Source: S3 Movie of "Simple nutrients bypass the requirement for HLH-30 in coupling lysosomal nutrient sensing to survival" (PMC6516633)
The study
The authors starve C. elegans larvae with or without HLH-30, the worm counterpart of the mammalian MiT/TFE transcription factors that control lysosome genes, then feed them again and score which worms are alive.

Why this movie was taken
It shows hlh-30(lf) worms (tm1978, a strong loss-of-function deletion) at the first larval stage (L1) after 33 hours of starvation. Eggs hatched in M9, a salt solution without nutrients, so the larvae arrested as L1. In the assay, starved worms are put on agar (NGM) dishes seeded with E. coli OP50 and scored at once; a worm counts as alive if it moves spontaneously. The caption does not say how long after transfer this clip was taken. Single panel, transmitted light, Leica M80 microscope with a 1.25x objective and IC80 HD camera. No fluorescent marker; colours carry no label information. No clock or scale bar is visible in the frames seen, and frame interval and playback speed are not stated; about half of the frames are repeats.

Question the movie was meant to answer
After 33 hours of starvation, what spontaneous movement, if any, does each mutant larva show?

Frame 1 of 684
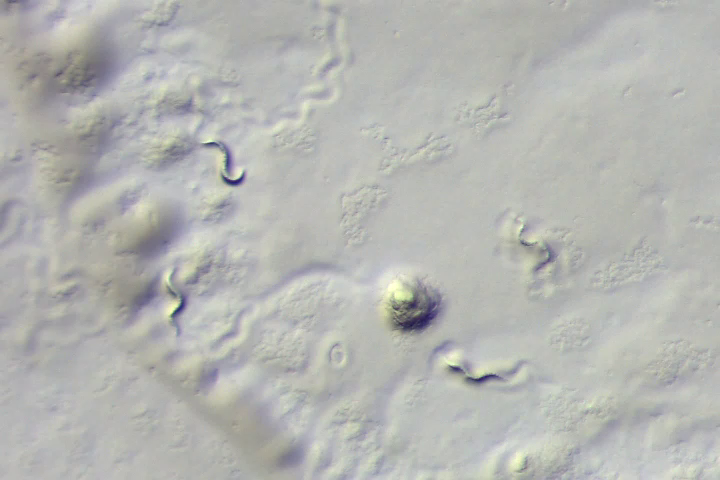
Four first-stage larvae lie on the agar, each a tube of cuticle, body-wall muscle, nerve cord and gut that normally crawls by passing dorsal-ventral bends along its length. Motor neurons contract muscle on one side while the opposite side relaxes, and a thin water film presses the worm to the surface so that the bends become thrust. Larvae hatched without food arrest as L1 and, in wild type, survive for days to weeks on internal stores. HLH-30 is known from other work to switch on autophagy and lysosomal genes, including lipases, when food is absent. Without it, these mutants probably struggle to turn stores into usable fuel, so the test is whether nerve and muscle can still drive movement after 33 hours.

All four bodies hold curved, wave-like postures, the upper-left one with a hooked end, but a still posture cannot separate a crawling larva from a paralysed or dead one. Sinuous grooves in the surface record earlier crawling, probably by worms on this dish, though not which worm made them or when. The granular patches are probably bacteria, so food may be within reach. Viability is undecided until bends are seen to change.

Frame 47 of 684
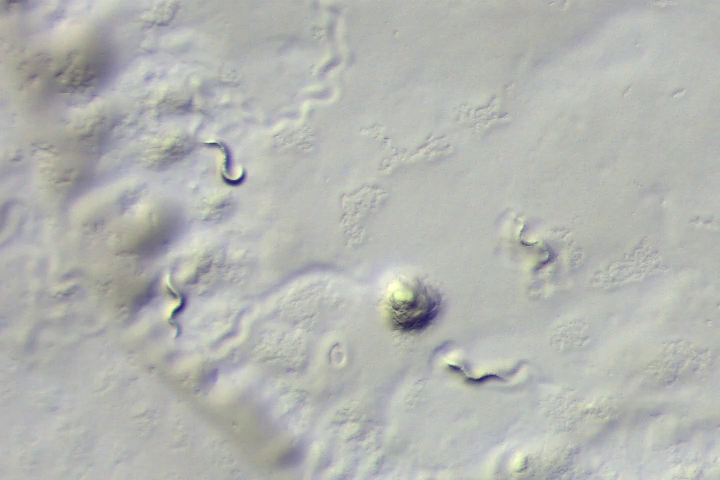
The hooked larva is creeping along its own path with the curled end leading. Granules in its mid-body shift about 2% of a body length, its tapering end draws back along a groove, and the curled tip advances, while the bends stay fixed on the agar. A body sliding through fixed bends is how *C. elegans* crawls: each bend passes backward along the muscle as the worm moves forward. The curled end is therefore probably the head. Motor neurons and body-wall muscle here still drive a complete, though very slow, wave.

The larva nearest it also moves. Its body slips slightly toward its thin lower end, the broader upper end withdraws and begins to uncurl, and the thin tip bends more. By the assay's criterion both probably count as alive. The larva beside the mound changes only slightly at the end near the mound, and the one in the granular patch holds its posture. For these two a stretch this short cannot separate pause, quiescence and death. Playback speed is unknown, so the creep cannot be given a rate.

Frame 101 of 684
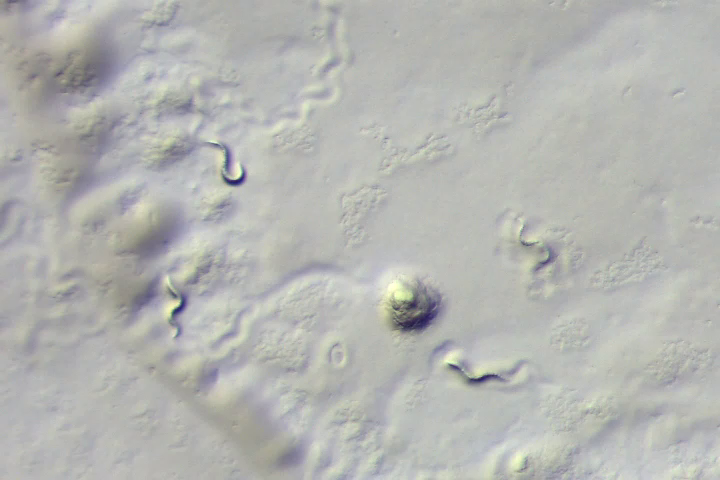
The hooked larva continues its slow crawl. Its mid-body granules have now advanced about 6% of a body length since the start, the thin trailing end has left more groove behind, and the leading tip turns farther up into the curl. Slow, steady sliding through fixed bends needs muscle on both sides to contract in sequence, so passive recoil cannot explain it. This mutant's locomotor circuit works, but at low output.

Its neighbour draws its upper end back and straightens it further, leaving a gentle bend. The larva beside the mound now slips about 2% of a body length away from the mound, toward its tapering end, which is probably the tail; if so, this is a small backward movement. Only the larva in the granular patch shows no movement. Three of the four therefore show the spontaneous movement the assay asks for. The feebleness could come from low fuel without HLH-30 or from starvation quiescence, and the frames cannot choose.

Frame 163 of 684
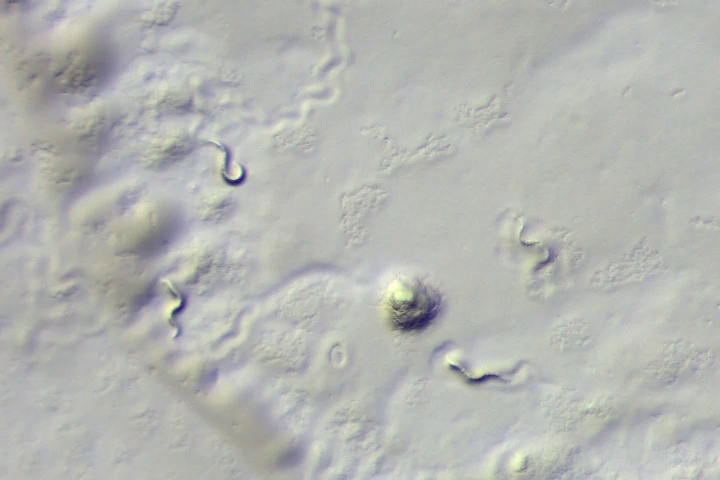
The hooked larva keeps creeping, now about 9% of a body length from its starting place, with its trailing end clear of the first stretch of groove. Its leading tip turns inward, so the curl begins to close. Muscle along the inside of that bend is probably contracting more strongly at the head, steering the worm round on itself as its body follows.

Its neighbour bends its upper end over into a small hook, to the side opposite its earlier curve, while the rest of its body stays still. The lower end tapers, so the hooked end is probably the head, where nerve-ring motor neurons drive head and neck muscle partly independently of the body wave. Going from one curve through straight to the opposite curve requires contraction on the new side, which cuticle recoil would not supply.

The larva beside the mound barely slips, and the one in the granular patch still holds its bends. The stillness of that last worm alone remains undecided between quiescence and death.

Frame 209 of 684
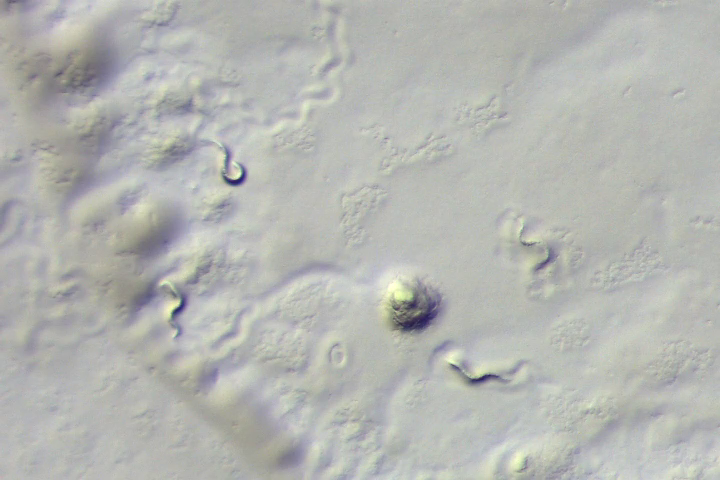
The hooked larva creeps on and has moved about one eighth of a body length since the clip began. Its leading tip curls farther inward, almost back to its own body, as the trailing end is drawn round the next bend. Its motor system is thus sustaining a slow travelling wave together with a strengthening head bend.

Its neighbour deepens the hook at its upper end and bends its thin lower tip slightly, while the mid-body stays put. Activity at both ends without a wave between them gives no thrust; weak muscle may fail to overcome the film and agar that hold the mid-body in place. The larva beside the mound slips farther toward its tapering end, and the end near the mound is pulled almost straight. The larva in the granular patch shows at most a trace of change at its lower tip. Three mutants therefore move spontaneously and would count as alive. The fourth is not yet scoreable.

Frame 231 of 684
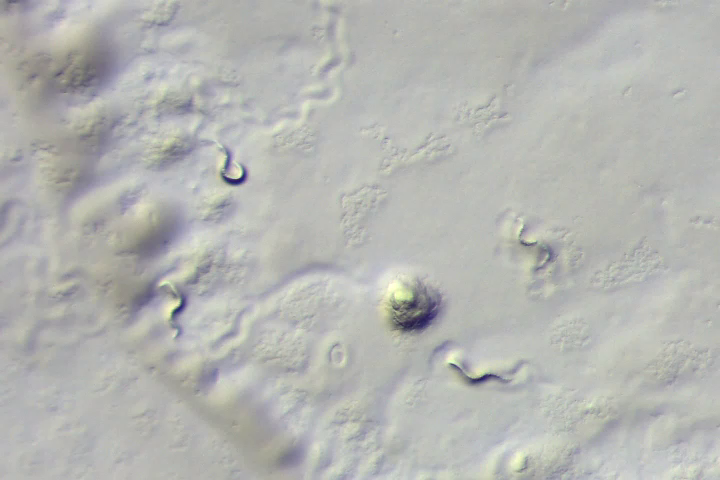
The larva in the granular patch starts to move. Its lower end reshapes, and granules along its mid-body begin sliding away from that end, so a worm that had seemed inert has working muscle and a motor circuit able to start moving on its own. Its long stillness was therefore a pause rather than death, as expected if starved L1s alternate rest and activity. Wild-type arrested L1s spend about a third of their time asleep (PMC6264389), though this clip cannot show that its rest was sleep.

The hooked larva does the opposite: its forward creep slows almost to a stop, and the base of its curl begins to flatten as muscle activity shifts from thrust to reshaping the leading end. Its neighbour holds its hook. The larva beside the mound slips slightly farther toward its tapering end. All four *hlh-30* mutants have now moved without any touch visible in the frames, so all four probably meet the assay's criterion for being alive.

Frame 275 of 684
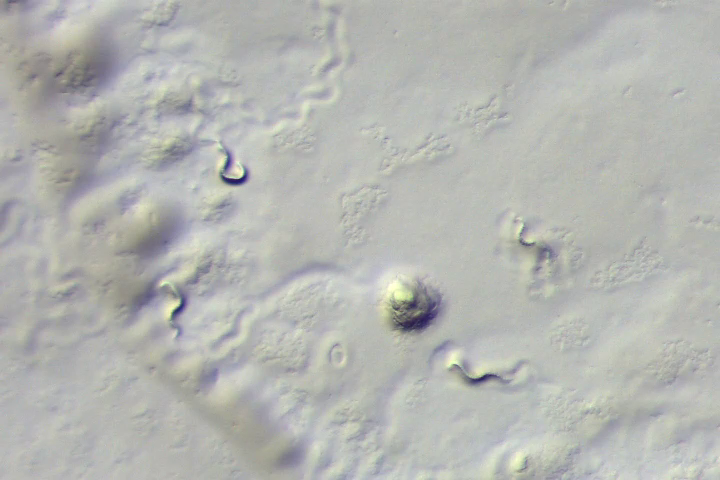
The larva beside the mound turns the end nearest the mound over into a bend, and its slip toward the tapering end stops. That end is probably the head, so head muscle on one side is contracting as the small backward movement gives way to a new bend. The worm in the granular patch keeps sliding toward its upper end, drawing its lower end back and leaving a mark where the tip lay. With the whole body sliding through its own bends, this is slow crawling, backward if the lower end is the head.

The hooked larva stops advancing and reshapes its leading end: the rounded curl becomes broad and flat along its base, and the thin trailing end swings straighter. Local contraction at that end is now acting without thrust. Its neighbour holds its hook.

The four worms are therefore out of step, each switching between creeping, bending and holding at its own time. That argues for separate, internally driven motor activity over a shared disturbance of the dish, which would have moved them together.

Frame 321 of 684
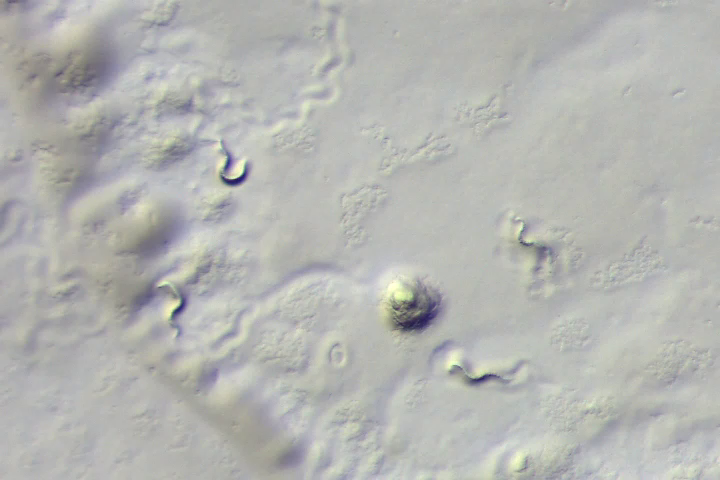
The hooked larva swings its leading tip outward, opening the curl into a broad U in the largest and quickest shape change it has made so far. The tip had been turned almost into the body, so muscle on the outer side is probably contracting as the inner side relaxes. The body behind it barely slides: a head swing, without the wave that would carry it forward.

The larva in the granular patch continues creeping toward its upper end, which begins to push outward as the lower end shortens away from its old position. The larva beside the mound deepens its new bend into an arch. Its neighbour across the plate, the worm nearest the hooked larva, stretches its hooked tip slightly farther out and otherwise holds.

Three of the mutants are thus bending or creeping within the same stretch. Muscle contraction survives 33 hours without food in these worms. The limit seems to lie in how strongly and how often a full wave is driven, and the frames cannot say whether low fuel, quiescence or damage sets it.

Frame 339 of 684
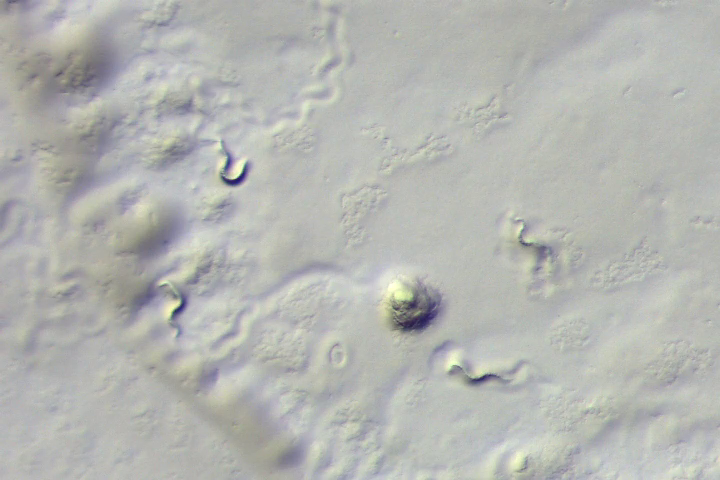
The hooked larva carries its outward swing farther, so that its tip leans away from the body and the U opens more. The swing began earlier and continues, which suggests sustained muscle contraction on the outer side of the leading end. The body behind it hardly advances, so this head movement is still uncoupled from thrust.

The worm nearest it lifts the tip of its own hook, a small change in the bend it has kept for some time. The larva in the granular patch goes on sliding toward its upper end by about 1% of a body length, a slow wave that has continued since it first stirred. The larva beside the mound keeps its arch with no clear change.

The interval is short, yet three of the four mutants move in it, so apparent stillness over short stretches mostly reflects how slow they are. Each movement remains small and smooth, as weak or infrequent muscle drive would produce.

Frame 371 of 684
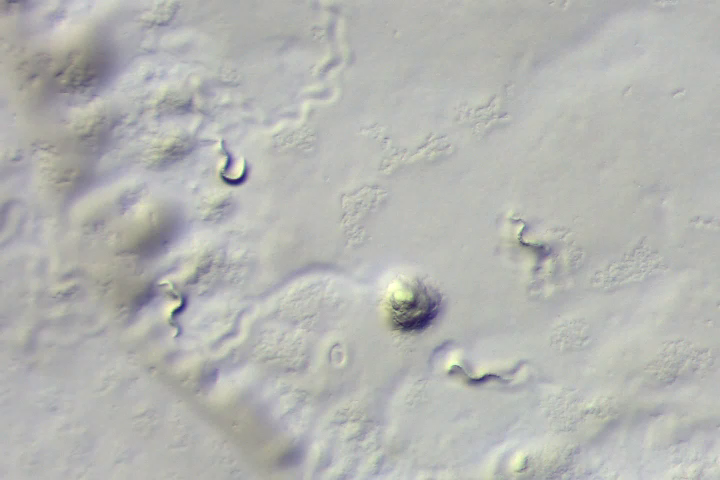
The larva in the granular patch creeps faster than before, about 3% of a body length toward its upper end. That end pushes outward into a new bend while the lower end draws up out of the bacteria. New bending at the leading end with the body following behind is a true travelling wave, only very slow.

The hooked larva brings its tip back inward, reversing the outward swing. Bending one way and then the other needs muscle on opposite sides to act in turn, so this is a slow head sweep and cuticle recoil cannot account for it. Its neighbour narrows its hook into a sharper bend nearer the tip, and its thin end shifts slightly. The larva beside the mound keeps its arch while its body begins to slide back toward the mound.

All four *hlh-30* larvae are therefore active, each at its own pace. None goes far, so low motor output is a better description than paralysis.

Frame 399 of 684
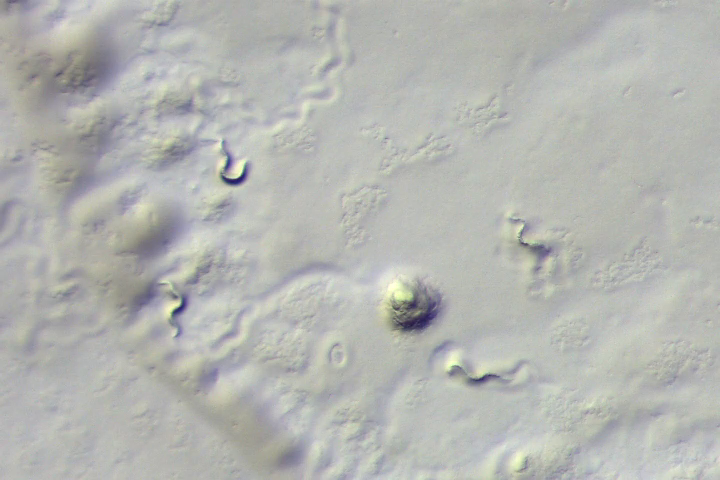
The hooked larva eases its tip outward again after drawing it in, so its leading end has now swung out, in and out. Alternating bends of this kind are what head motor neurons produce when they excite muscle on the two sides in turn. Here the rhythm is slow and the body does not follow.

The larva in the granular patch slides a little farther toward its upper end but is slowing, with its upper end now turned well outward and its lower end short and blurred among the bacteria. The larva beside the mound keeps its arch and slides slightly toward the mound, the reverse of its earlier slip. The hooked larva's neighbour only lifts its hooked tip a little.

A change in sliding direction matters biologically, because crawling the other way needs the bends to pass along the body in the opposite order. The mutant beside the mound thus probably still switches between backward and forward drive, although each run covers only a few per cent of its length.

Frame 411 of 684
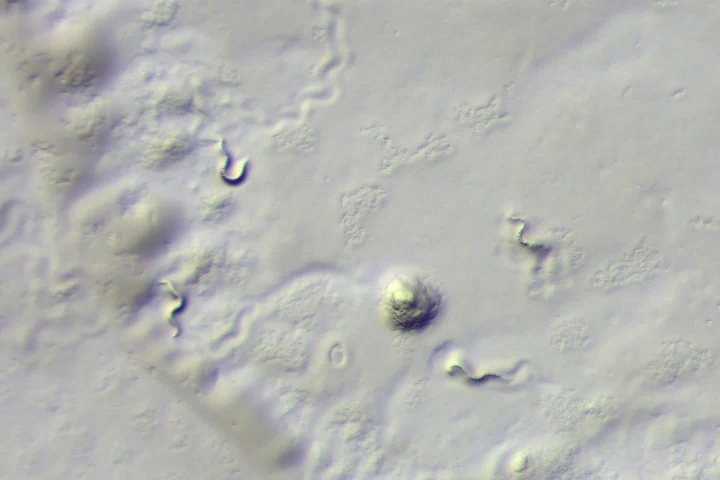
The hooked larva leans its leading tip slightly farther outward, continuing the swing it had begun. Even in this short interval muscle on the outer side of that end is probably still contracting or the inner side relaxing, while the rest of the body keeps its place.

The worm in the granular patch has almost stopped creeping, and its upper end stays turned outward. The hooked larva's neighbour moves the tip of its hook by a barely visible amount, and the larva beside the mound keeps its arch without clear change. The creeping worm's run therefore ends in a hold with its new posture kept, as cuticle and agar can keep a bend with little muscle work. A hold this brief says nothing about whether low fuel or quiescence ends a run.

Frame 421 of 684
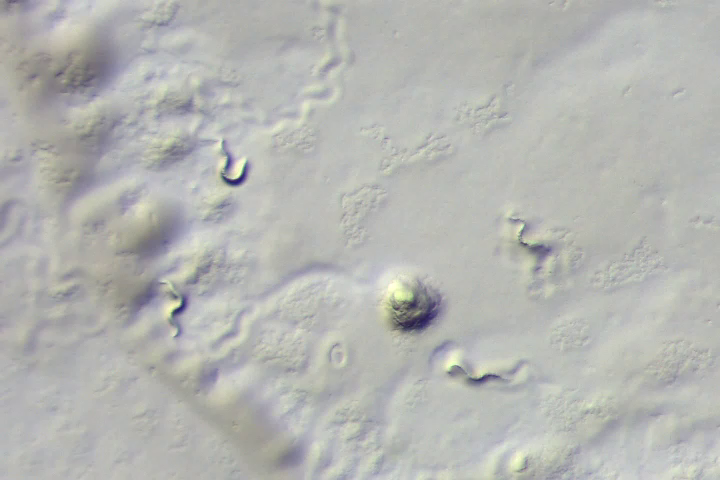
All four *hlh-30* larvae come close to rest in this short interval. The hooked larva ends its outward lean and shows at most a slight easing of the tip inward. The larva in the granular patch stays in the posture it reached after its long creep, the hooked larva's neighbour keeps its narrowed hook, and the one beside the mound keeps its arch.

Each has already moved on its own, so this common hold is best read as a pause between episodes. Pauses of this sort fit a motor system driven only now and then, through low fuel or quiescence, and the frames cannot tell these apart. No bend is lost as they rest, which needs no muscle tone if the agar and cuticle hold the shape.

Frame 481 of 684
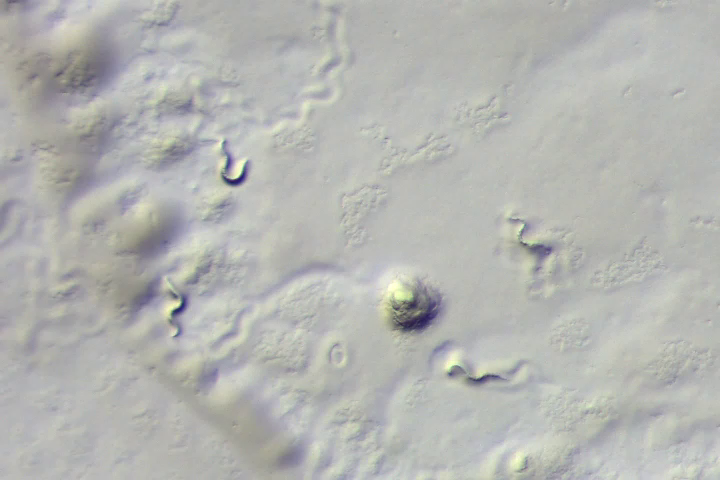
The worm nearest the hooked larva swings its upper end out of the hook until it is nearly straight, with slight bending along the rest of its body. It had curved one way, straightened, hooked the other way and now straightens again, so its head end has gone through most of one slow sweep. Motor neurons there must still excite muscle on both sides in turn.

The larva beside the mound deepens its arch at the end near the mound and slides a little farther toward it, so the bend is growing at the end that leads. The hooked larva flexes slightly at its tip, and its thin trailing end turns over a little. In the granular patch the worm reshapes its short lower end but no longer slides appreciably.

Three or four mutants thus move in this stretch, two of them by clear bends. The movement still produces almost no travel, which fits weak or infrequent muscle drive and does not identify its cause.

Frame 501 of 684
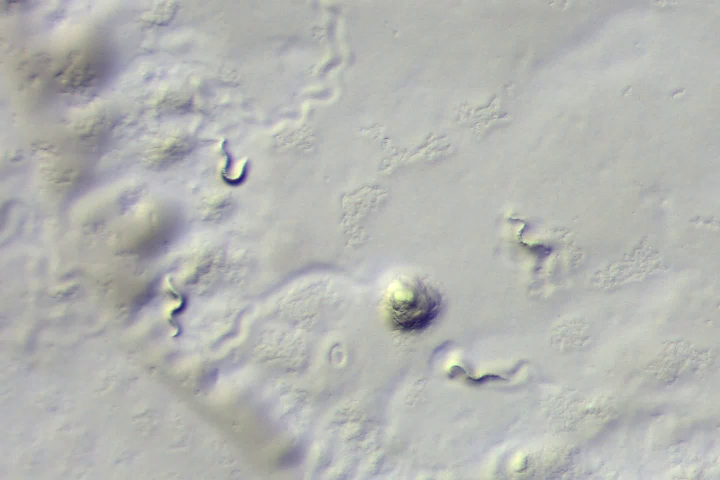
The hooked larva's neighbour carries its upper end past the slant it had reached and stands it more upright, continuing the same swing away from its former hook. The movement keeps one direction over successive intervals, so it is a slow head sweep in progress: muscle on the side opposite the hook is probably still shortening.

The larva beside the mound lowers the tip of its arch a little farther, which closes the bend. The hooked larva hardly changes, and the one in the granular patch holds the posture left by its creep. The two active worms bend only at the end near the sweep or arch, with no wave passing back, so there is no thrust in this stretch. Their bends grow steadily, which a twitching or dying muscle would be less likely to produce, although the frames report shape and not muscle activity.

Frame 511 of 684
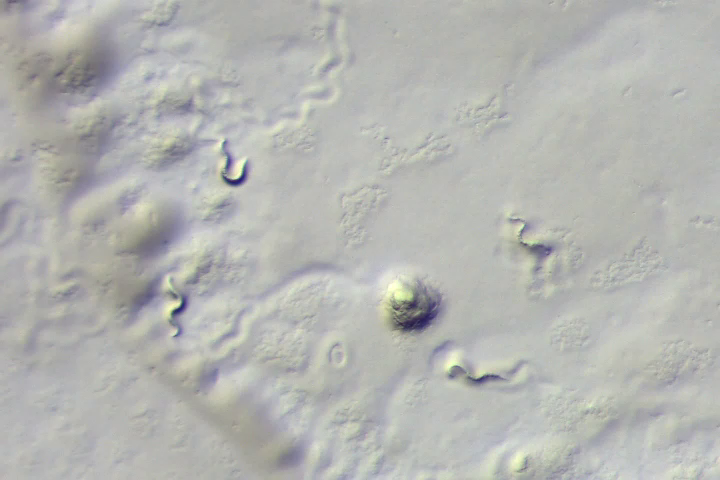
The hooked larva draws its leading tip slightly inward, tightening the U, while the rest of its body keeps its place. This reverses its last outward lean and continues the slow alternation of its head end, probably by weak contraction of muscle on the inner side.

The other three move very little. The hooked larva's neighbour keeps its upper end upright, the worm beside the mound keeps its deep arch, and the one in the granular patch stays still. So short a hold in worms that have moved before is a pause and carries no evidence of death. Activity in these mutants comes in small bouts that start and stop separately in each worm.

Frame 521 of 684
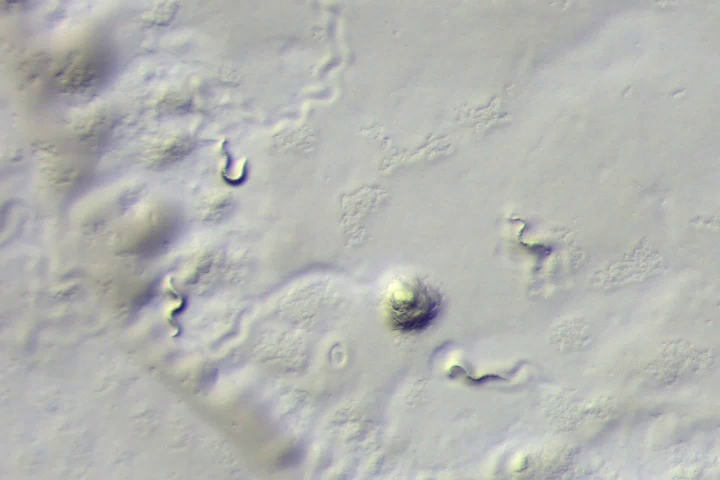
The hooked larva keeps tightening its U very slightly, and its neighbour tilts its upper tip a little farther in the direction of its sweep. Both are continuations of movements already under way, too small to count on their own, and they suggest muscle still shortening slowly at the leading ends.

The worm beside the mound and the one in the granular patch hold their postures. No body slides, so the mutants are bending without crawling for now. The combination of long pauses, slow head bends and rare runs is what low motor output would look like, whether its cause is scarce fuel, quiescence or damage. Nothing in these frames separates them.

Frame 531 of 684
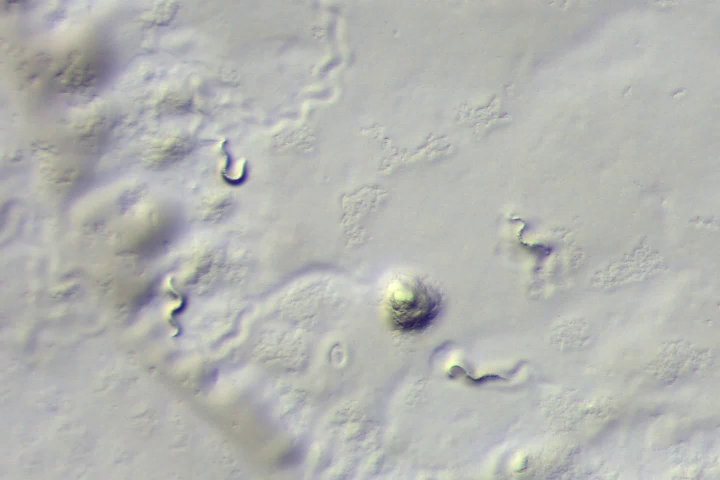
All four *hlh-30* larvae are nearly still in this short interval. The hooked larva's tip and its neighbour's upright end shift by barely visible amounts, the worm beside the mound keeps its arch, and the one in the granular patch keeps the posture it has held since its creep ended.

The granular-patch worm's hold is now long, and it was also still for a long time before its run. Long rests around one slow run fit quiescence in a starved larva, but a worm short of fuel could show the same pattern. Testing which would need a stimulus, because sleeping worms rouse when stimulated. All four have earlier movement to their credit, so no score changes.

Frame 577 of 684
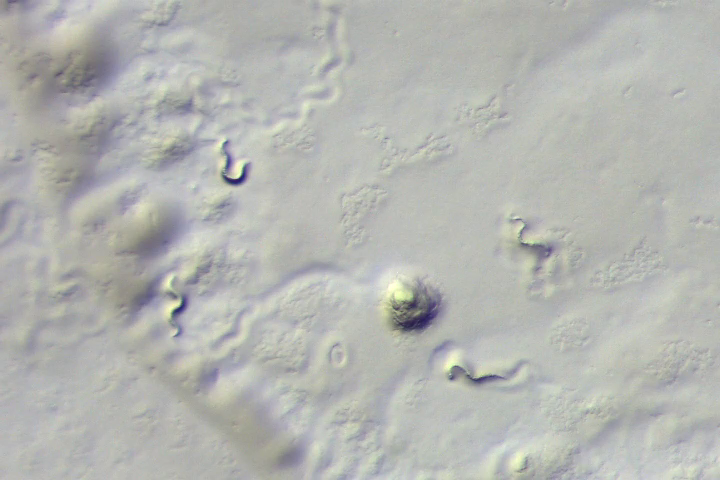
All four *hlh-30* larvae move in this interval. The hooked larva's neighbour completes its sweep: its upper end passes upright and curves to the side opposite its earlier hook, so it has bent, straightened and bent the other way. The hooked larva turns its tip outward, starting a counter-bend beyond the U. Bending past straight in either worm needs active contraction on the new side.

The larva beside the mound closes its arch toward a curl and slides about 1% of a body length toward the mound, with the bend growing at the leading end. In the granular patch the worm reverses, now sliding back toward its lower end, which begins to extend and bend down again. Its long rest has ended without visible stimulation. Reversing the slide requires bends to pass along the body in the opposite order, so command of crawling direction probably survives. Output is low in every worm, yet the basic elements of locomotion, head bending, wave and reversal, are still present.

